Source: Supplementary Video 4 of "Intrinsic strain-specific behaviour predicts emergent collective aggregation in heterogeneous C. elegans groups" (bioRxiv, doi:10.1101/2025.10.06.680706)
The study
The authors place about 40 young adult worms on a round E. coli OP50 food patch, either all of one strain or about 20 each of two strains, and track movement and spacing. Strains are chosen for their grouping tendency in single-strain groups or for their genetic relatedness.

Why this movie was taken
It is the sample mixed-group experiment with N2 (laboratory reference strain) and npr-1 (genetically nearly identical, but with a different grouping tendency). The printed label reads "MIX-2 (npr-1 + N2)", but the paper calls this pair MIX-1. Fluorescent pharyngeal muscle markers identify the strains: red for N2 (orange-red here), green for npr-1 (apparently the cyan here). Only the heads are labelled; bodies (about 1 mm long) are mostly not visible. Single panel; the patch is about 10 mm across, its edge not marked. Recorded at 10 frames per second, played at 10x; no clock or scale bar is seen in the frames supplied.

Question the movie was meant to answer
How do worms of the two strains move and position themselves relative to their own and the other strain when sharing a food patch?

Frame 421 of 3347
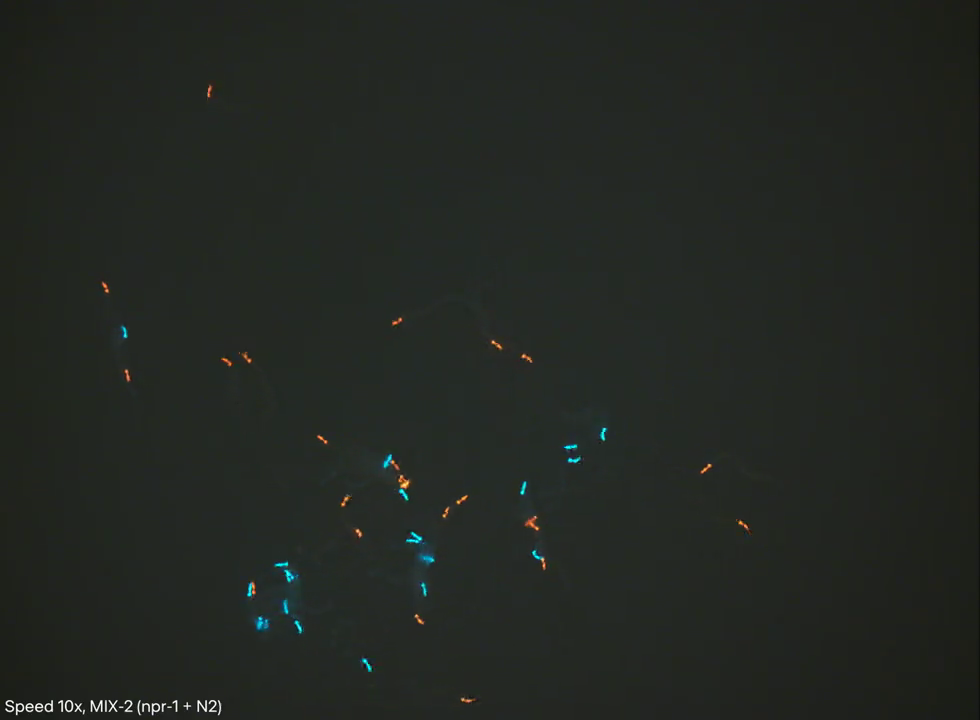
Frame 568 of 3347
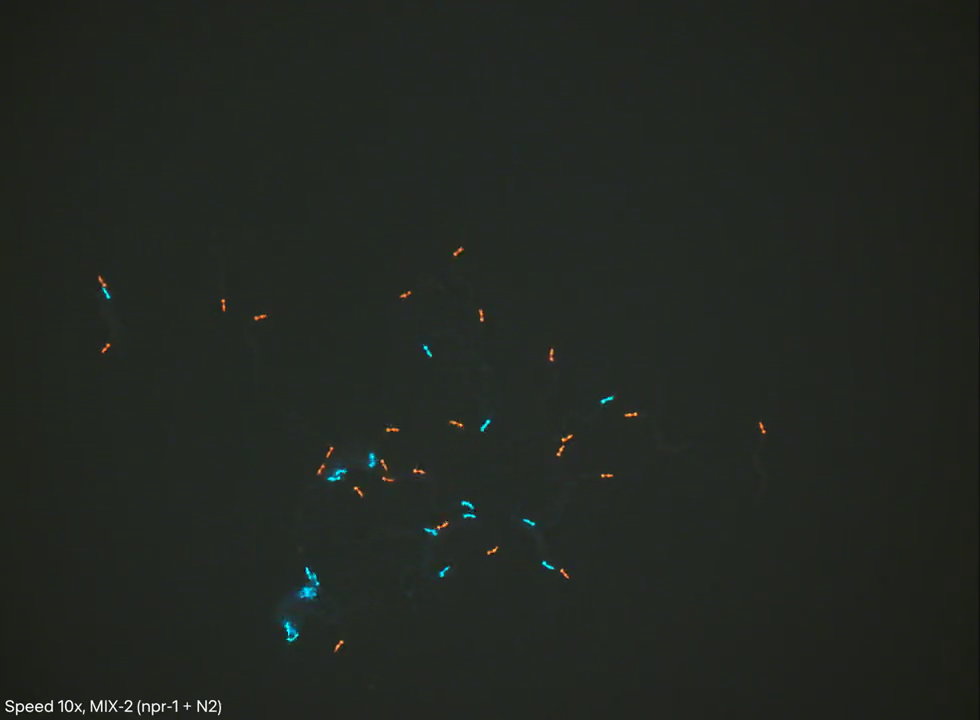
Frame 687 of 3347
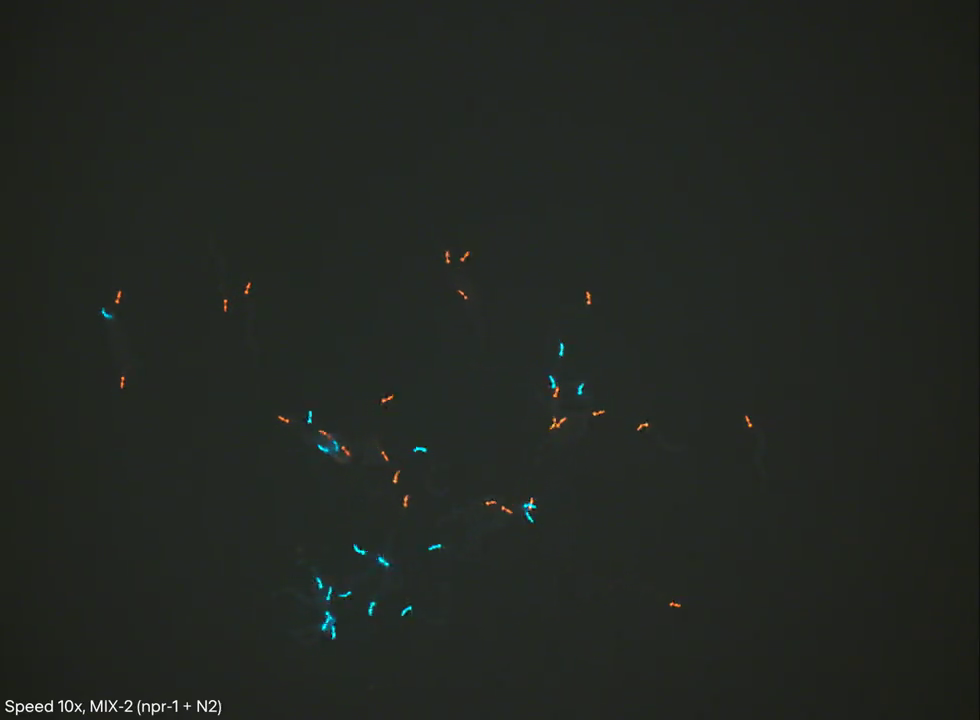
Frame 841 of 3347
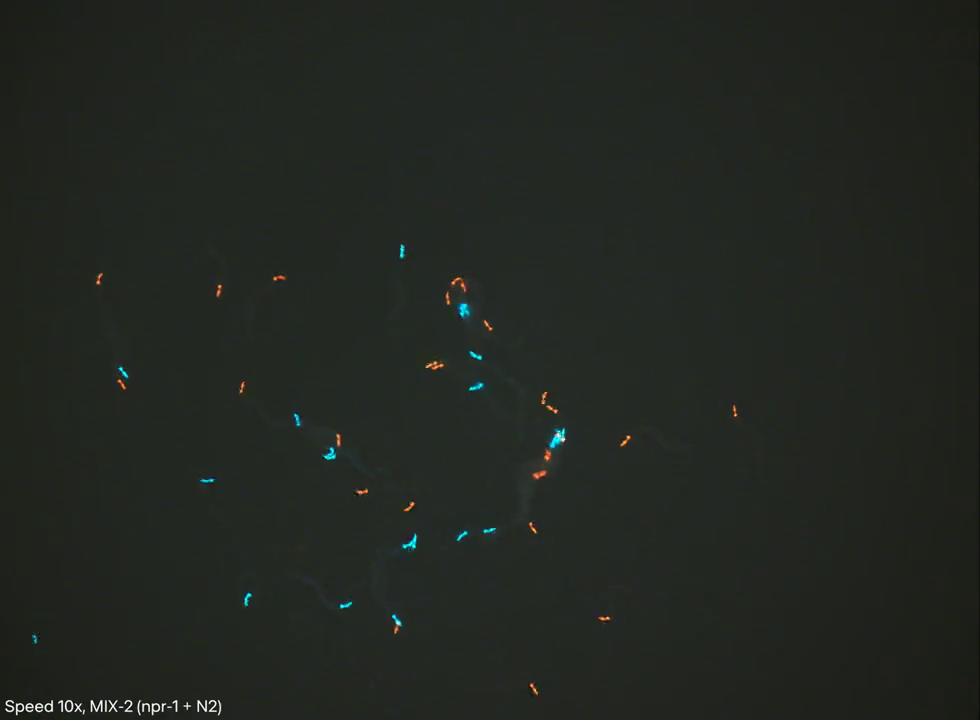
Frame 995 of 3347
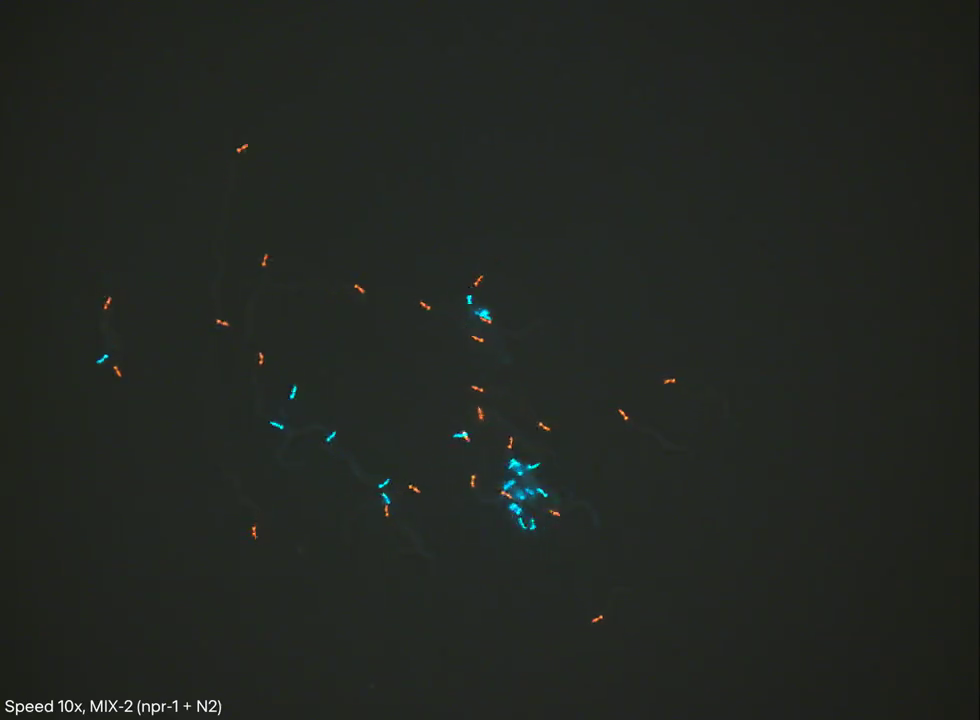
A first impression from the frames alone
An npr-1 head seems to stay in one small outlying area for about a third of the movie, living like the N2 beside it. Nearly every whole-field sample from 287 to 1435 shows an npr-1 head in the same small outlying zone. From 383 to 687 it sits roughly in line between two nearly unmoving N2. Over the same period other npr-1 worms build, leave and rebuild two clumps. By 1527 the zone is empty and two npr-1 heads circle with N2 farther inward. The notes record a lingering far-side npr-1 but not how long the site stayed occupied. In other work, loss of npr-1 gives fast movement on food and aggregation, so lone dwelling this long is unexpected. It could be a stable individual state, an unwell or injured worm, a local food or oxygen refuge, or an effect of N2 neighbours. One worm is the simplest reading, but the samples cannot exclude successive visitors.

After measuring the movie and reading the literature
One npr-1 worm lingers alone at the food's edge
One worm from the normally clumping npr-1 strain stayed away from its own kind near the outer margin of the food for about a third of the movie, and because two similar stays occur on a plate with no other strain, N2 neighbours are not needed, but what holds such a worm there is not shown.

First, what went against my reading. I tested whether the lawn margin slows npr-1 worms in general. It does not clearly do so: with the long stays removed, lone npr-1 at the margin move 37.5 px per 30 frames in this movie (12 tracks) and 36.9 in the CB4856 mixture (9), no slower than at the centre. Lone npr-1 are not enriched at the margin here either. So the cause of the stay is not shown.

The observation itself holds. An npr-1 head enters a small zone at the left of the field by frame 241, and 0 of 207 samples are empty until it leaves rightward at 1483-1513. It is one worm until about 1081. A second npr-1 then passes close by, so identity afterwards is likely but not proven. It is not one long dwell: only at about 380-760 is it nearly still, moving 8.3 px per 30 frames, like the N2 beside it (9.5). Later it moves 23-30 px yet stays local. It crawls in and out normally, which argues against injury.

The zone lies at 0.95 of the inferred lawn radius; the N2-only movie outlines the lawn as a clean ring. The edge is inferred from worm positions, since it is not visible.

The useful control is the npr-1-only movie. It has two lone stays, 942 and 552 frames, just as slow (8.5 and 11.2 px). The first relies on tracking with other heads sometimes near. All 3 of 3 lone npr-1 stays of 300 frames or more, in three npr-1 movies, are at the margin, 2 of them with no N2 on the plate. The CB4856 mixture has none (longest 228). So N2 are not needed, but such stays are uncommon, and the reader's refuting condition is met in kind rather than in frequency.

N2 contact may contribute. Pooled, other npr-1 move 21.4 px with one N2 near against 43.8 with none, and the source plots slowing for either neighbour strain. But at the margin the difference vanishes (37.0 against 40.0).

The paper reports pooled speed, clustering and spacing, not single stays, and names bordering as a confound. The nearest paper I opened, PMC3527333, reports bordering as a population trait linked to npr-1; PMC6522220 reports density-dependent slowing. What is left is a small, descriptive addition: 3 stays on 2 plates. Residence time and radial position of all lone npr-1 in the seven replicates would test the cause.

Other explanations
1. Contact with N2 slowed it (density effect blind to strain): main cause about 15%, contributor about 30%. For: other npr-1 away from their own strain move 43.8 px with no N2 within 1 mm and 21.4 with one; at middle radius 66.1 (6 tracks) against 19.7 (12); Supp. Fig. 1a plots slowing for either neighbour type; with two N2 near the resident moves 11.1, others 19.6. Against: at the margin there is no such difference in other npr-1 (40.0, 6 tracks, against 37.0, 8 tracks), nor at the centre (22.2 against 24.6); 2 of 3 long stays had no N2.
2. Spontaneous dwelling state unrelated to place, about 35% as the main driver; it overlaps with the best explanation. For: a check shows no general slowing at the margin. Against: 3 of 3 long stays are there.
3. Stable solitary individual, about 8%: it arrives, speeds up and leaves, but cannot be followed all movie.
4. Unwell worm, about 3%: crawls normally on arrival, later and on leaving.
5. Successive visitors: under 3% before 1081 (0 of 207 samples empty, neighbours far); a single swap at 1093-1117 about 25%.
6. Artefact: under 1%; the head changes pose and moves independently of the N2 heads around it.

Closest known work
PMC3527333 (opened, passages read) is nearest: social strains accumulate on the oxygen-poor lawn border, and the ancestral npr-1 allele in an N2 background raises bordering. Same: npr-1 at the edge. Differs: population scores, not one worm's stay.
PMC6522220 (opened, passages read): both strains slow with neighbour density, more in npr-1, and lone npr-1 are mostly fast; the model has stochastic switching between slow and fast crawling. Differs: no long lone stay in the passages read.
PMC7202895, PMC10752585, PMC8660023 (abstracts only): oxygen-driven slowing; roaming and dwelling states. Not opened, so leads only.
Left as new: minutes-long single-worm stays of npr-1, 3 events; a small addition.

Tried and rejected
- First reading, that the margin holds npr-1: weakened by the speed-by-radius test and by the lack of enrichment; probability lowered from 75% to 40% for cause.
- N2 contact halves npr-1 speed: holds pooled but not at the margin or centre.
- Automatic linking broke the resident's track (241-799 only); replaced by a wider gate, a zone count and direct viewing.
- Lawn edge from the median image failed: only shading and compression blocks.
- N2 long stays are not all at the margin: some are at 203-247 px from the assumed centre.
- Dwell search allowing up to two same-strain neighbours counts stays repeatedly; medians not used.
- Speed samples within a track are not independent, so no significance is claimed; track counts are given.
- Video 3 and the simulation movies were not opened.

